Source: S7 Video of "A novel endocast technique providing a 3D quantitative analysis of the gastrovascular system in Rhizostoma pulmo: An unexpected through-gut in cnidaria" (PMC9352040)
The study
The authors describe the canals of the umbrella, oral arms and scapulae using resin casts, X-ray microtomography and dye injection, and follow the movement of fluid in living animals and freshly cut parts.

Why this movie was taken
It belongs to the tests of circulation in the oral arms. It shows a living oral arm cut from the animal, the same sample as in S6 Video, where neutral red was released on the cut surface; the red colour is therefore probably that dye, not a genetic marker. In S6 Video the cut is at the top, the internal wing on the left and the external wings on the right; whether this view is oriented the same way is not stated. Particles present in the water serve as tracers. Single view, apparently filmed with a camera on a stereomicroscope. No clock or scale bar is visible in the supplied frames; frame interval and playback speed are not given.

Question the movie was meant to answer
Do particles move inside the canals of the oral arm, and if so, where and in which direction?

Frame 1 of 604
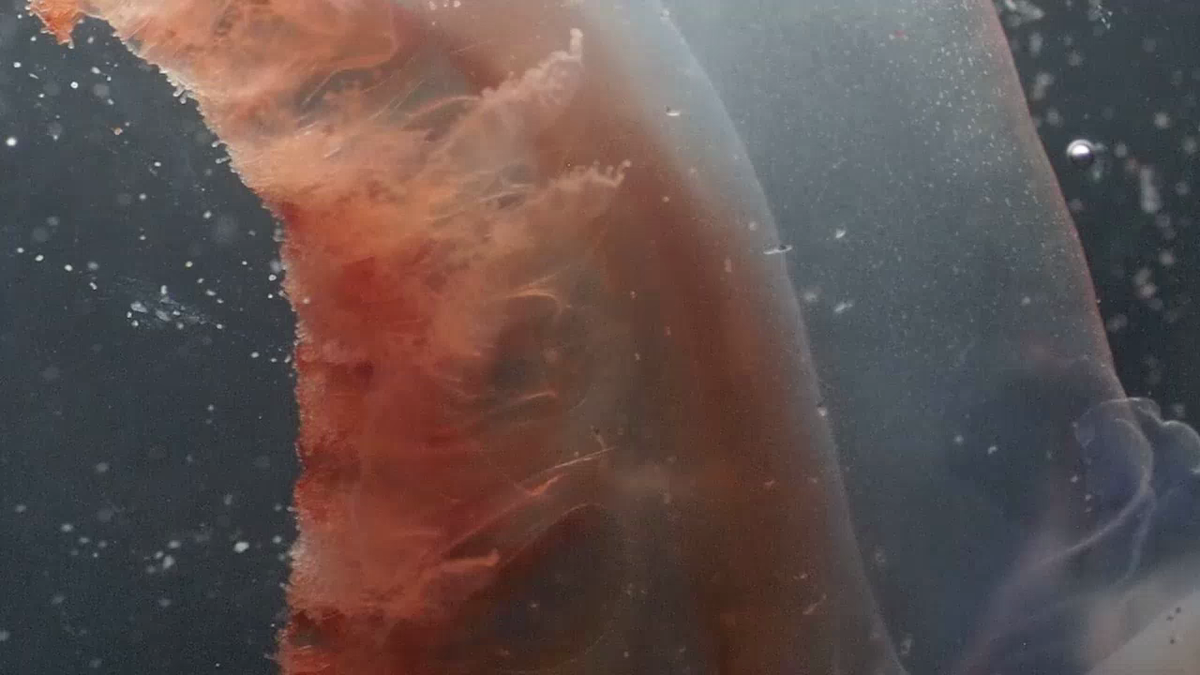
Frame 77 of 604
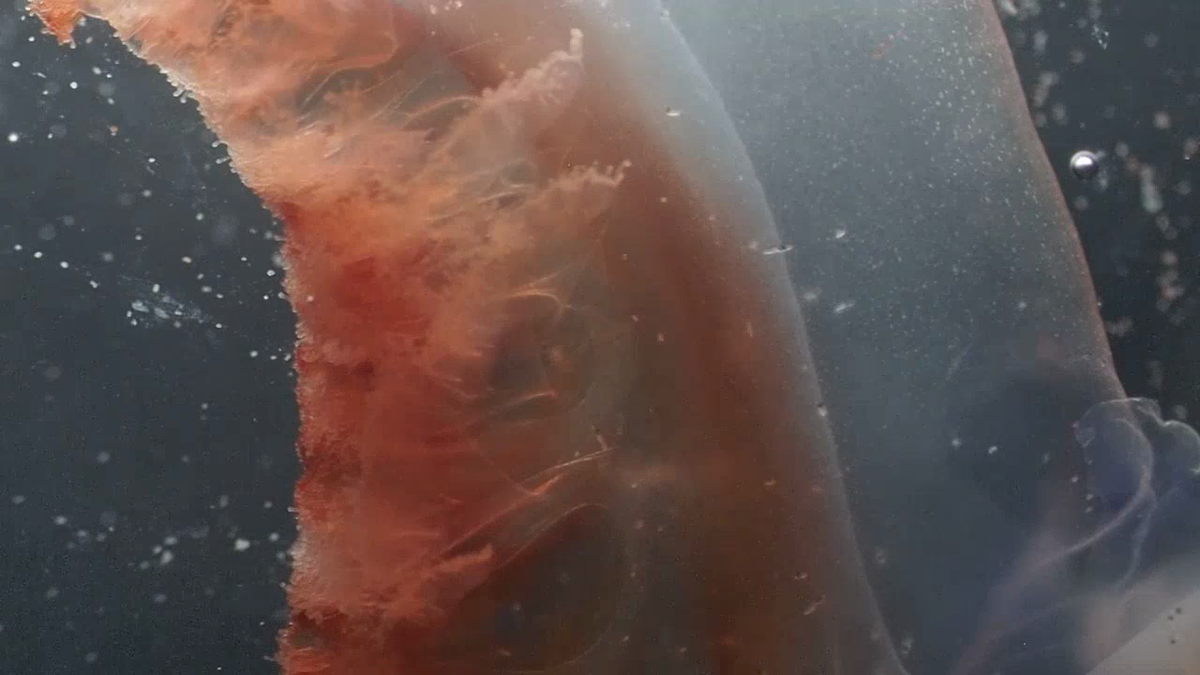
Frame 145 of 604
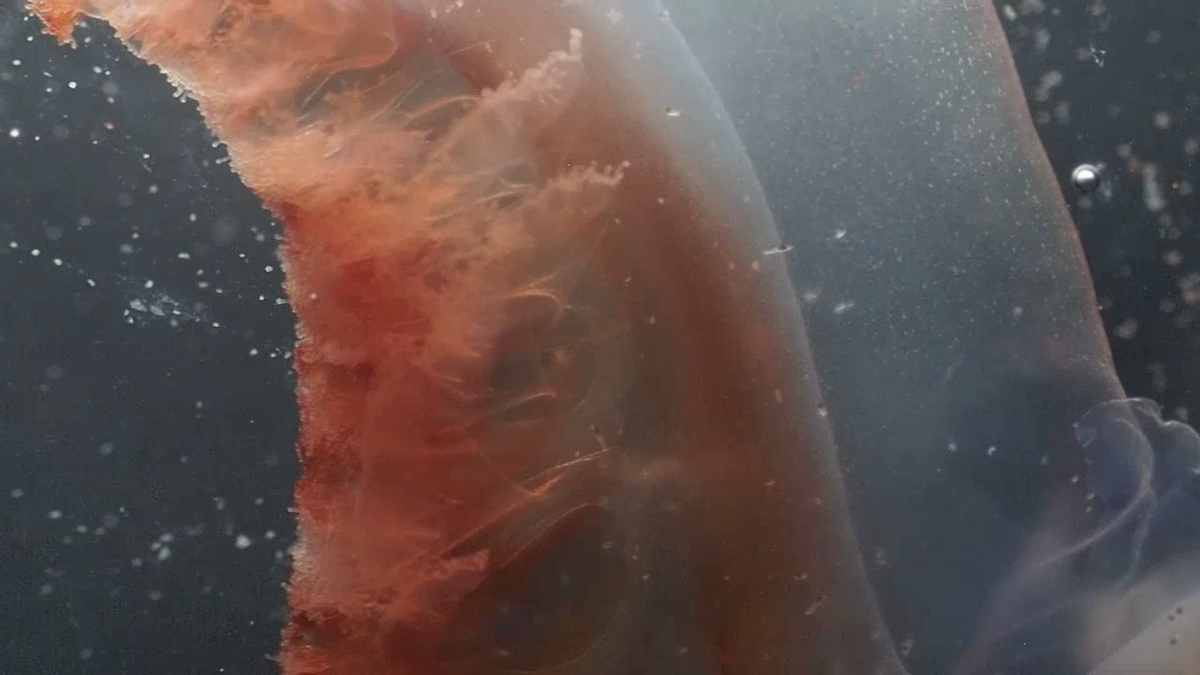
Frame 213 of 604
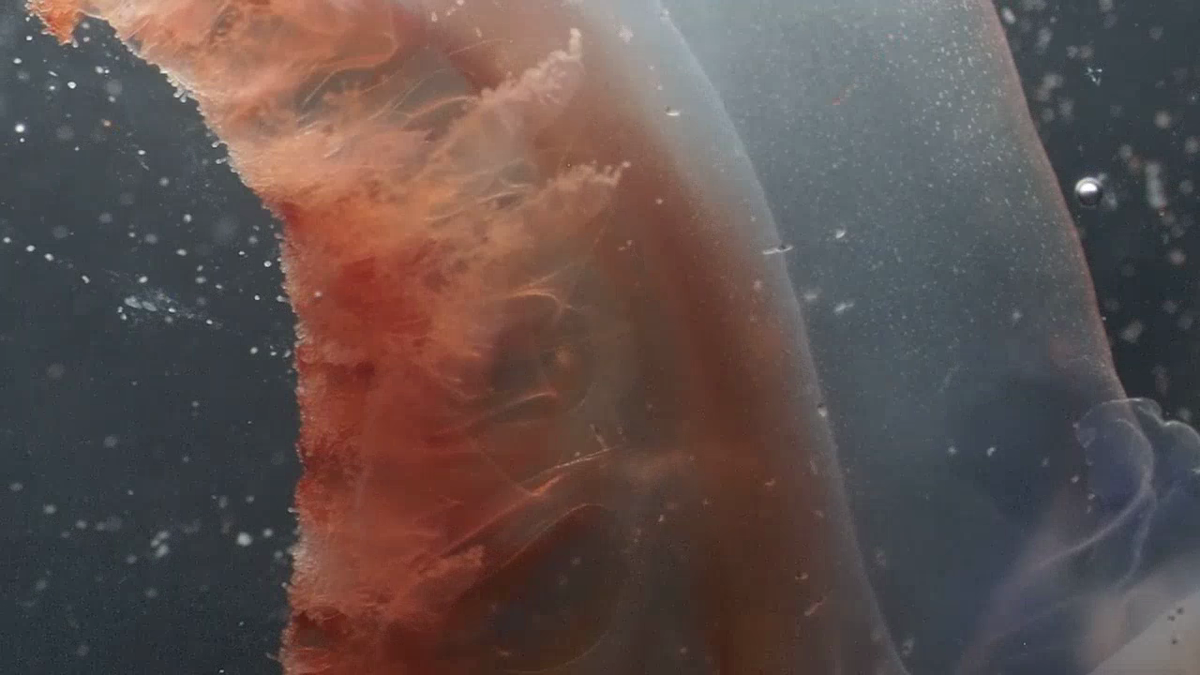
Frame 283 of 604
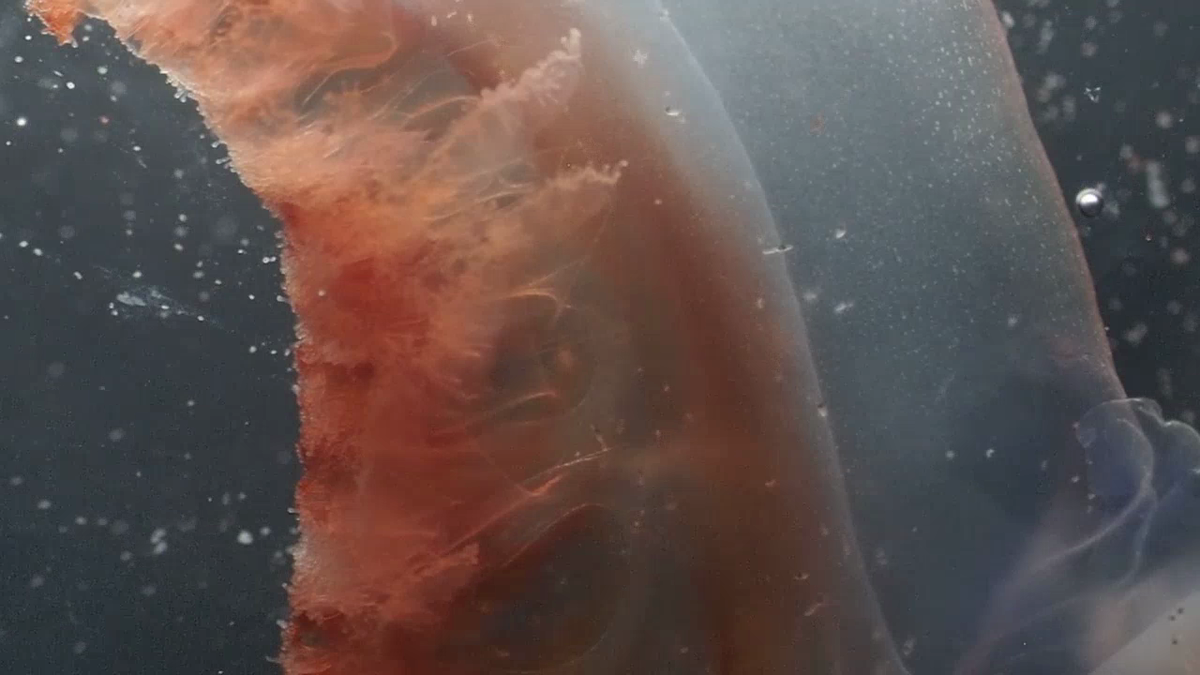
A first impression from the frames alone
Two opposed internal streams persist side by side in a cut arm with no bell. Seen: about ten or more particles at a time on the mesoglea side travel with the bubble, while those on the frill side run against it, through the whole movie and along the curve of the arm. No rhythmic squeezing, pause or reversal accompanies them. Established: opposed flow in two hemi-canals, attributed to ciliated gastrodermis, is reported for R. pulmo. Inference: the lining drives both streams without the bell. What remains unexplained is how the two directions stay apart, since no wall is visible here. They could be separated by a septum, run as two stacked canals, or share one lumen whose opposite walls beat in opposite directions.

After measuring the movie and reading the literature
Two opposite streams in a cut jellyfish arm
In one cut jellyfish arm, particles run steadily down one channel and up its neighbour with no bell to pump them, which is what the authors filmed the movie to show, and they already describe how the pressed-together middle of the canal limits mixing of the two streams.

A rhizostome jellyfish takes in and expels water through canals in its oral arms. This movie shows one arm cut from the animal, with particles as tracers. The first reader saw two opposed streams running without the bell and asked what keeps them apart.

What the movie cannot test comes first. No cilia are visible, there is no fixed or inhibited arm, and there is one focal view. Cilia as motor and a closed wall are therefore inferences from the paper.

The streams are real in this one arm. On the mesoglea side all 29 tracks went downward, in 472 of 472 windows. On the frill side 336 of 368 windows went upward; the 31 downward windows belong to 6 of 22 tracks. Five of those six drift obliquely towards the frill. I think they lie in water above or below the arm, because particles over the clear mesoglea move similarly, but water left of the arm does not match, so a side branch is possible. Both main directions last from start to end. Tissue drift is far smaller than the movement. The water at right does move down like the right stream, and so does the bubble in it; only the left stream and the curved paths rule out drift.

Between the streams, along the upper arm, is a strip with no tracks. Artificial particles at ordinary stream speed were tracked there 12 of 12 times, but faint, very slow ones were missed. The strip favours a closed middle; it does not prove it. Tissue shows no dominant short rhythm, while an added half-pixel oscillation was detected. Individual frill-side particles do speed up and slow down, so 'no pause' holds for the stream only.

The paper gives the anatomy: sections with two lumina joined by a pressed strip, which is not fused but in contact through a crenulation that limits exchange. It cites this movie for outward flow in the external and inward flow in the internal hemi-canal, reports no reversal, and describes the particles again in its response to reviewers. Dye in S6 and Fig 10, from the same experiment, and Fig 9b, from a whole animal, agree on the outward stream. The inward stream repeats in no other movie.

The nearest other paper, on Cotylorhiza, reports a similar double circulation with imperfect sealing. The finding is thus the purpose and published result of the movie. What remains new is a count of directions and an empty gap.

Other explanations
1. One open lumen whose opposite walls beat in opposite directions, about 6%. For: the strip is not fused; faint slow particles in the gap would be missed. Against: two lumina in sections; 0 tracks in the gap; speed does not taper towards it (+0.67 and -0.58 px/frame at the margins), but on only 2 and 5 tracks.
2. Stacked canals overlapping in depth, about 2%. Against: streams lie side by side; depth untested.
3. Water above or below the arm, under 1% for the main streams, which follow the arm's curve and oppose each other; likely for the five oblique left tracks.
4. Muscular pumping, about 1%. Against: no dominant short-period tissue motion where a 0.5 px control was found. Unexplained: slower left-stream variation. Pressure exchange at the cut end was not tested.

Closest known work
PMC9352040 (source, opened): same movie, observation and explanation. Left as new: only the counts of direction and the particle-free gap.
PMC12617847 (Cotylorhiza tuberculata, passages opened): nearest other paper; double constricted oral-arm canal, outward flow in the outer part, inward in the inner part, attributed to gastrodermal cilia; the two sides can be parted with a needle and dye slowly crosses. Differs in species and in using dye in whole animals, not particles in a cut arm.
PMC6989091 (zebrafish central canal, abstract only): opposed flow in one lumen; a lead for rival 1, not a test.

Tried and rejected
Outflow towards the frill as an exception to inward flow: 5 oblique tracks, unresolved in depth, not claimed. Speed map of the left stream: place explains 20% of variance, time 10%, track identity 54%, so no fixed map or rhythm is established. S6 dye kymograph: messy front, not used. First squeeze measure by edge position: jumped (SD 14 px), replaced by patch registration with a positive control.

